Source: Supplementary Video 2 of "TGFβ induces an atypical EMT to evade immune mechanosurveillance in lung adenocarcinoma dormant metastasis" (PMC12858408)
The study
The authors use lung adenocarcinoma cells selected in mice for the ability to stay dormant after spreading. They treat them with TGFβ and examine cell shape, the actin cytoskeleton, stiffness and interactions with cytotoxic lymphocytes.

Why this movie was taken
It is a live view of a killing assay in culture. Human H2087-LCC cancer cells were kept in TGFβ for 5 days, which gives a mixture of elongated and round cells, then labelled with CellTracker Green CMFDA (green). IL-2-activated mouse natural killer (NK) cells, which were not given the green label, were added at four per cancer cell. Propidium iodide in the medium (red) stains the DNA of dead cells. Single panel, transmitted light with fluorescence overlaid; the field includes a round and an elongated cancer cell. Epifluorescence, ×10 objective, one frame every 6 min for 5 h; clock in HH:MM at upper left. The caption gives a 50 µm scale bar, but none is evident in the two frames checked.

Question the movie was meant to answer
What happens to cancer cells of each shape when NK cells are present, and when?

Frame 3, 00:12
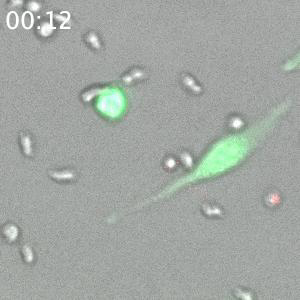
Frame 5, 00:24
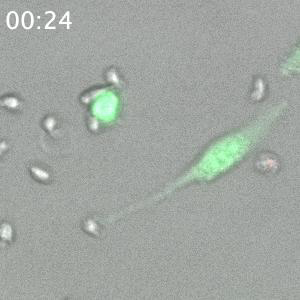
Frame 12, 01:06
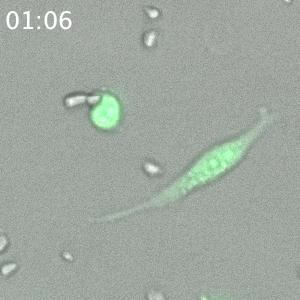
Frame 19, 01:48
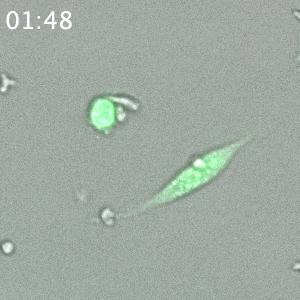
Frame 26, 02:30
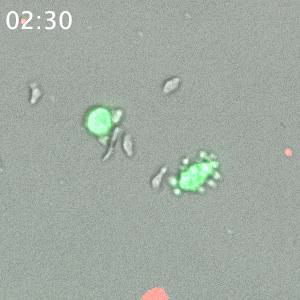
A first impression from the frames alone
Transient beading of both processes soon after NK cells settle, about 50 min before the collapse. Frames: at 01:24 the processes are fairly smooth and an NK cell touches the flank. At 01:30 small beads or fragments sit at the far tip of the upper process and along the long process, where an NK cell now sits. By 01:42 the upper process is smooth again and the long process is thin. The collapse comes only at 02:18-02:24. Established: perforin pores can admit calcium and be repaired, and repeated sublethal hits by cytotoxic lymphocytes can add up. Inference: this may be a first, repaired hit or a calcium-driven contraction of the whole cell, which would date the start of the attack better than the collapse or propidium iodide. Ordinary retraction leaving fragments, or a small focus change, would also fit. The notes do not describe this beading.

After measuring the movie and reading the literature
Tip beading also occurs without killer cells
Small beads really do appear for one frame at both ends of one spindle cancer cell as killer cells sit on it, but one cell of the same line filmed without killer cells shows tip beads in about half of its frames, so beads alone cannot date the start of an attack.

The first reader saw beads at both ends of a spindle cancer cell at 01:30, soon after NK cells settled, and proposed a first, repaired hit. The tests that would show this, calcium imaging, a repair marker and perforin-deficient NK cells, cannot be run here, so its cause stays untested.

The beads are real. In frame 16, two lie at the upper tip and several along the long process, at 6 to 16 times noise. The upper ones are absent in frames 15 and 17. Sharpness, frame differences and the neighbouring round cell are normal, excluding defocus, splice and drift. Strong beads at both ends occur in 1 of 24 frames before collapse. A second, weaker episode, missed by the first reader, falls in frame 24, the last intact frame.

Two details suggest a simpler account. The upper process had already shortened in frame 15, and from frame 15 to 16 the body moved about 9 pixels, roughly 11 µm, toward the long process. One bead sits where the tip had been in frame 14. By inference, a thin tether stayed attached at the old tip and swelled briefly.

The key comparison is Video 1: one TGFβ-treated cell of the same line, no NK cells. With a dust speck masked, strong puncta lie near both ends in 29 of 60 frames, though the detector also counts ruffles. In frame 32 both tips are beaded; in frame 33 they are nearly clear, and the tail then shortens. Beads that come and go therefore do not require NK cells.

Several measurements go against this reading. The control cell ruffles constantly, whereas the NK-exposed cell was mostly smooth, so the control does not show that this cell would have beaded alone. Upper beads fall in 0 of 14 frames before an NK cell settled and 2 of 10 after; chance alone would give this about one time in six. Both bead frames have an NK cell on the long process. But NK cells were also on or beside it in frames 17-20 and 23 with only weak upper puncta. A sublethal hit or a mechanical tug remains possible.

The paper does not describe the beading in the text searched, and its stills skip both moments. Its other killing figures show endpoints. Swellings on retraction fibres are known, as are reversible sublethal hits by T cells and edge retraction in NK killing. All that is left as new is a coincidence in one cell. The observation stands; its use as an attack marker is not supported. Counting bead episodes in many spindle cells with and without NK cells would be the cheap test.

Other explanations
1. First sublethal, repaired cytotoxic hit or calcium-driven contraction (about 14%). For: timing 0 of 14 versus 2 of 10 frames, body step, recurrence one frame before collapse; published CTL hits are reversible and add up when spaced under 50 min. Against: NK cells are also on or beside the process in frames 17-20 and 23 with upper puncta of only 0-8.2; beads occur without NK cells; n=1; no reporter.
2. Mechanical response to NK contact, a tug or local detachment, without a lytic hit (about 13%). For: an NK cell sits on the long process in both bead frames and the process thins after frame 16. Against: the upper, untouched end also beads, and it had shortened one frame earlier. An NK cell already touched the flank then, so this is not decisive.
3. Debris or NK fragments at the tips (about 2%). Against: both ends in the same frame, lined up with the processes, upper ones gone next frame. Colour cannot decide.
4. Focus, compression or splice artefact (about 1%). Against: checks.

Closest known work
PMC9950420 (opened), nearest: local swellings on retraction fibres, and an abrupt rise in tension making membrane tubes pearl. Same: beads on thin tethers. Differs: other cells, tetraspanin focus, no NK cells. Left as new: only the coincidence with NK contact in one cell.
PMC8410835 (opened): reversible sublethal perforin hits by CTL that add up. Same logic as the first reader; differs in having calcium and damage reporters, CTL not NK, and no process beading in the passages read.
PMC8323222 (opened): on NK contact MCF7 lamellipodia stall and retract, actin depolymerises within 2 min and PI enters 1-1.5 min later. Differs: leads straight to lysis, no recovery.
PMC12858408 (source, opened): same movies, beads not mentioned.
PMC7617726 and PMC11187097 (not opened, abstracts only): migrasomes on retraction fibres.

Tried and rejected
Defocus, drift and splice: rejected. Bead colour: unreadable. Texture registration in frames 15-18 has low correlation (0.66-0.79) because an NK cell overlies the body; only the direction is used. The first control count (52 of 60 either end, 29 both) included a static dust speck and body-edge texture; replaced by a check, which requires puncta 30 px or more from the body centre and masks the speck (31 upper, 51 lower, 29 both, 53 either, of 60). Control body speed not compared because its segmentation jumps. The control has a different scale (33 px for 50 µm) and contrast, so z is relative to each movie's noise and rates are only roughly comparable. A check returned no output. Searches for neurite beading by cytotoxic cells and reversible NK-induced retraction gave no direct match.

